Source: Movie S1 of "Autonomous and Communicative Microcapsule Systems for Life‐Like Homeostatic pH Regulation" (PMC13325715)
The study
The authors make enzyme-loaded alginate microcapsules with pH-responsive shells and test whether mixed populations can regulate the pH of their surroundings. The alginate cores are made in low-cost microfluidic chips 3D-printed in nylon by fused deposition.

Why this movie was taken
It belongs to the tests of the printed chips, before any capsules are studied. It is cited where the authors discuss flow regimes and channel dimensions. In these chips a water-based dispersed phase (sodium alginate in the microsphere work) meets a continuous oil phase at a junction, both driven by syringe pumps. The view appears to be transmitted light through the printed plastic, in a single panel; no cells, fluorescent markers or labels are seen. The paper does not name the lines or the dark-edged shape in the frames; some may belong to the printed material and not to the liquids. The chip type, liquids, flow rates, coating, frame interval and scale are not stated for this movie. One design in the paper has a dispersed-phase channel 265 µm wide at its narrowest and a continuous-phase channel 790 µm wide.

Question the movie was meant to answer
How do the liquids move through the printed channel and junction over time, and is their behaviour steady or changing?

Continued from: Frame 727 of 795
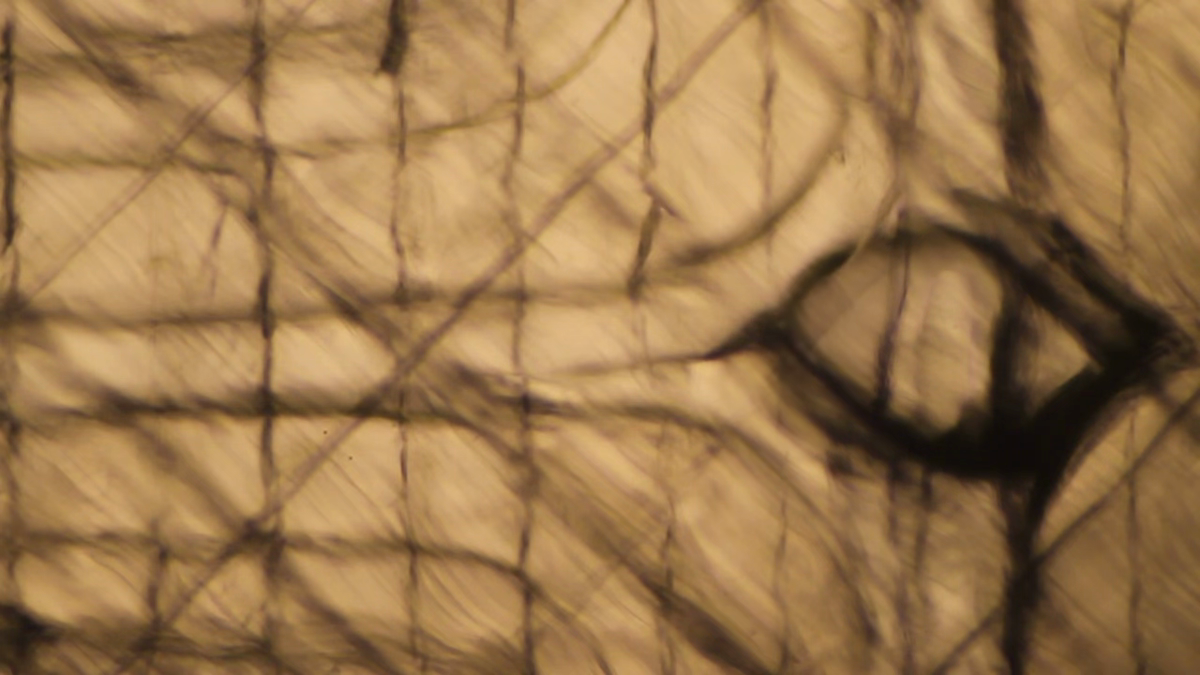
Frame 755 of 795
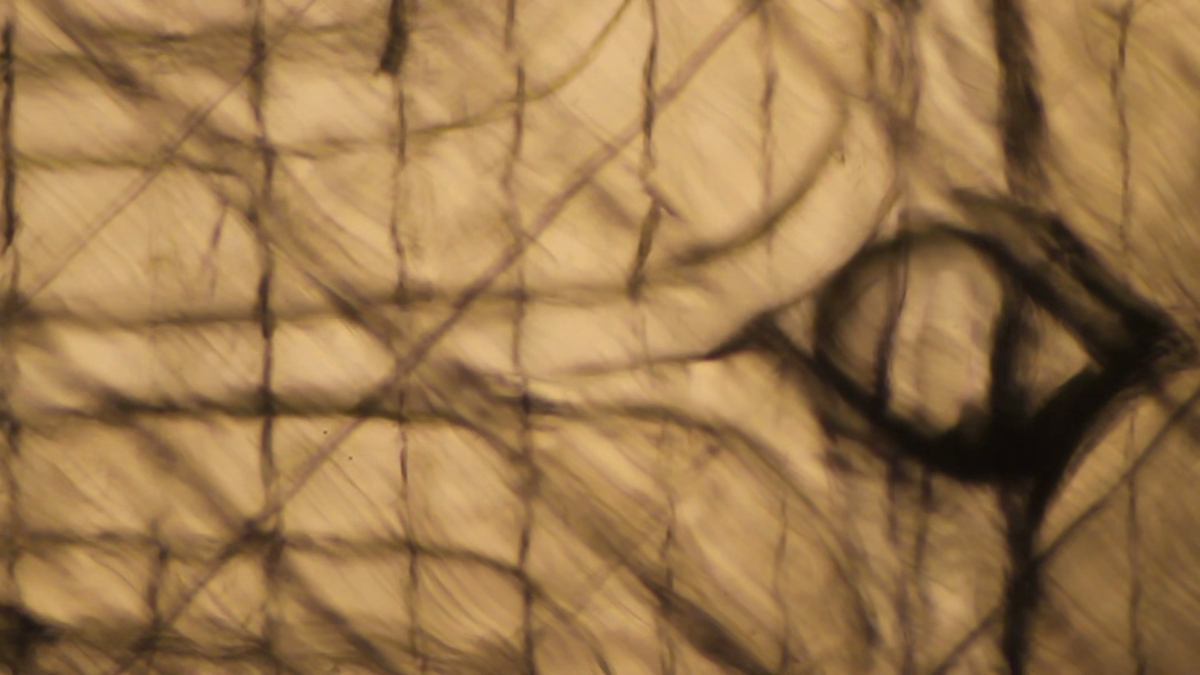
The junction completes a ninth cycle. The dispersed phase swells slowly for about 14 frames, mostly over the flank opposite the leading rim, then within five more wraps both sides to the far end of the dark point. Four frames later a shaded body fills much of the outlet while the inlet is still full. A couple of frames after that, the body lies separate and far downstream and the front has recoiled; the outlet then clears.

While still joined, the outlet body lies toward the leading-rim side and is continuous with shading there, while a dark margin slants from the point across the outlet. The larger lobe is only partly drained. Liquid therefore probably escapes mainly over the leading edge, as the bridge in the last release suggested, with oil from the other passage pressing along the slanting margin. The lobe's larger side need not be its exit route. The instant of breakup falls between frames, but the free drop shows that it occurred.

A comparable lobe stood at frame 133; seven cycles since average about 87 frames, slightly less than the first five, and still support sustained, nearly periodic dripping or squeezing.

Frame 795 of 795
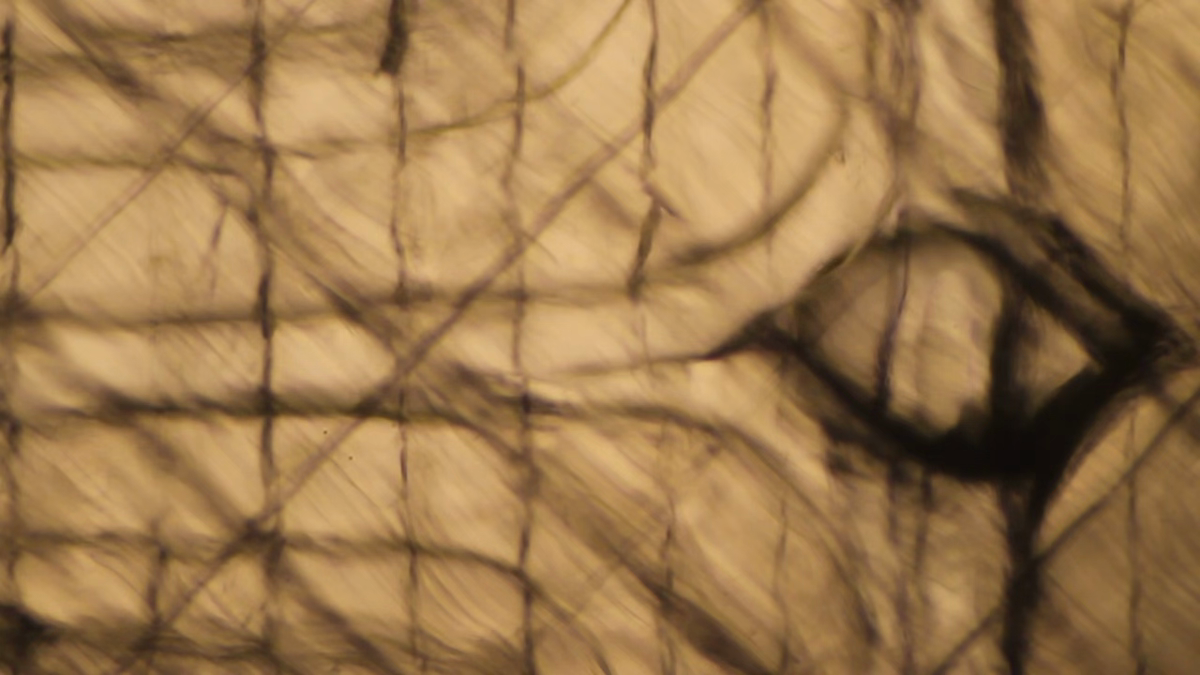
The dispersed phase is loading the inlet for a tenth time, and the movie ends before another release. The rounded front barely moves over about the first third of the interval, then advances and tapers into the narrowing mouth. A small pale pocket, probably oil, still lies ahead of it and the outlet stays clear. A dark rim lengthens along the usual flank before the tip fills, so the local bias persists to the end.

A similar stage stood at frame 537. Three cycles since average about 86 frames, against about 89 between the first five releases, so the junction keeps its form of pulsing across nine releases but has quickened slightly. Slow refilling and abrupt escape fit dripping or squeezing, with interfacial tension holding the liquid until it overruns the printed edge and oil carries it off. Pulsation from the syringe pumps could still help set the rhythm. Each release left a separate body of similar length in the outlet, which suggests fairly uniform drops, but true drop size remains unknown because motion blurs them and no scale is given.

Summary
The printed junction works as a repeating fill-and-release valve between two liquids, probably alginate and oil. The dispersed phase loads a tapered inlet and bulges over its printed edges, then escapes into the outlet as a separate body. Oil drag and pressure probably drive the escape, and interfacial tension pinches the neck and rounds the front left behind.

The movie opens partway through a load. There are nine releases, near frames 52, 139, 229, 317, 408, 491, 579, 663 and 749, spaced about 84–90 frames apart (mean about 87). In each full cycle, the front stays nearly still for about the first third, then advances. The bulge over the leading flank starts between a third and halfway through and grows ever faster. It then collapses within about five frames, and the front snaps back, as at frame 413, just after the fifth release. Frames 201 and 611 show loading, and the movie ends in a tenth load. All nine releases leave a free body that spans the outlet and leaves the view within a few frames.

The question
The flow is unsteady within each cycle but nearly periodic across cycles. The movie answers this clearly for timing: the same slow growth and abrupt collapse occurs nine times, and frames 201 (loading) and 413 (recoiled) show the two phases. Repeated release of separate bodies shows dripping or squeezing, and argues against steady co-flow or a stable jet. Bodies that span the outlet favour squeezing, known elsewhere as a filling stage followed by necking (PMC6555794).

It answers partly how drops form. The instant of rupture falls between frames, but different cycles catch different stages: a broad bridge at frame 749, a narrow waist at frame 229, and a detached body with the inlet still full at frame 579. Recoil therefore follows the break. The bodies look two to three channel widths long and similar from cycle to cycle, but motion blur may stretch them. The liquids, flow rates, frame interval and scale are not given, so real frequency, speed and drop volume cannot be stated. Pump pulsation remains a possible contributor to the rhythm; syringe pumps can pulse at low flow (PMC7231304).

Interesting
1. The bulge reaches a similar extent before every collapse. Release may therefore occur at a threshold of volume or oil-passage blockage, which would favour uniform capsule cores. I am fairly sure of the repeat, less of the cause. Hold both flows fixed but change syringe diameter, recording oil pressure and drop volume: a filling threshold predicts an unchanged period, whereas pump pulsation would follow the altered motor steps.

2. One flank always starts bulging first, by only a few frames, while the opposite lobe often grows larger. The bias is well supported; uneven edges, wetting or oil supply could each cause it. Swap the oil lines, recoat the channel, and compare reprinted chips using microCT.

3. The last four intervals average about 85.5 frames, against 89 for the first four. The difference exceeds the timing error of about a frame, so a slight quickening is likely if frames are evenly spaced, but eight intervals cannot separate a trend from slow wandering. Another movie from the study, which appears to show the same junction, cycles every 39–46 frames and first quickens, then slows, so wandering is plausible. Longer, time-stamped recordings with flow sensors would separate drift from pump settling or changing wetting.

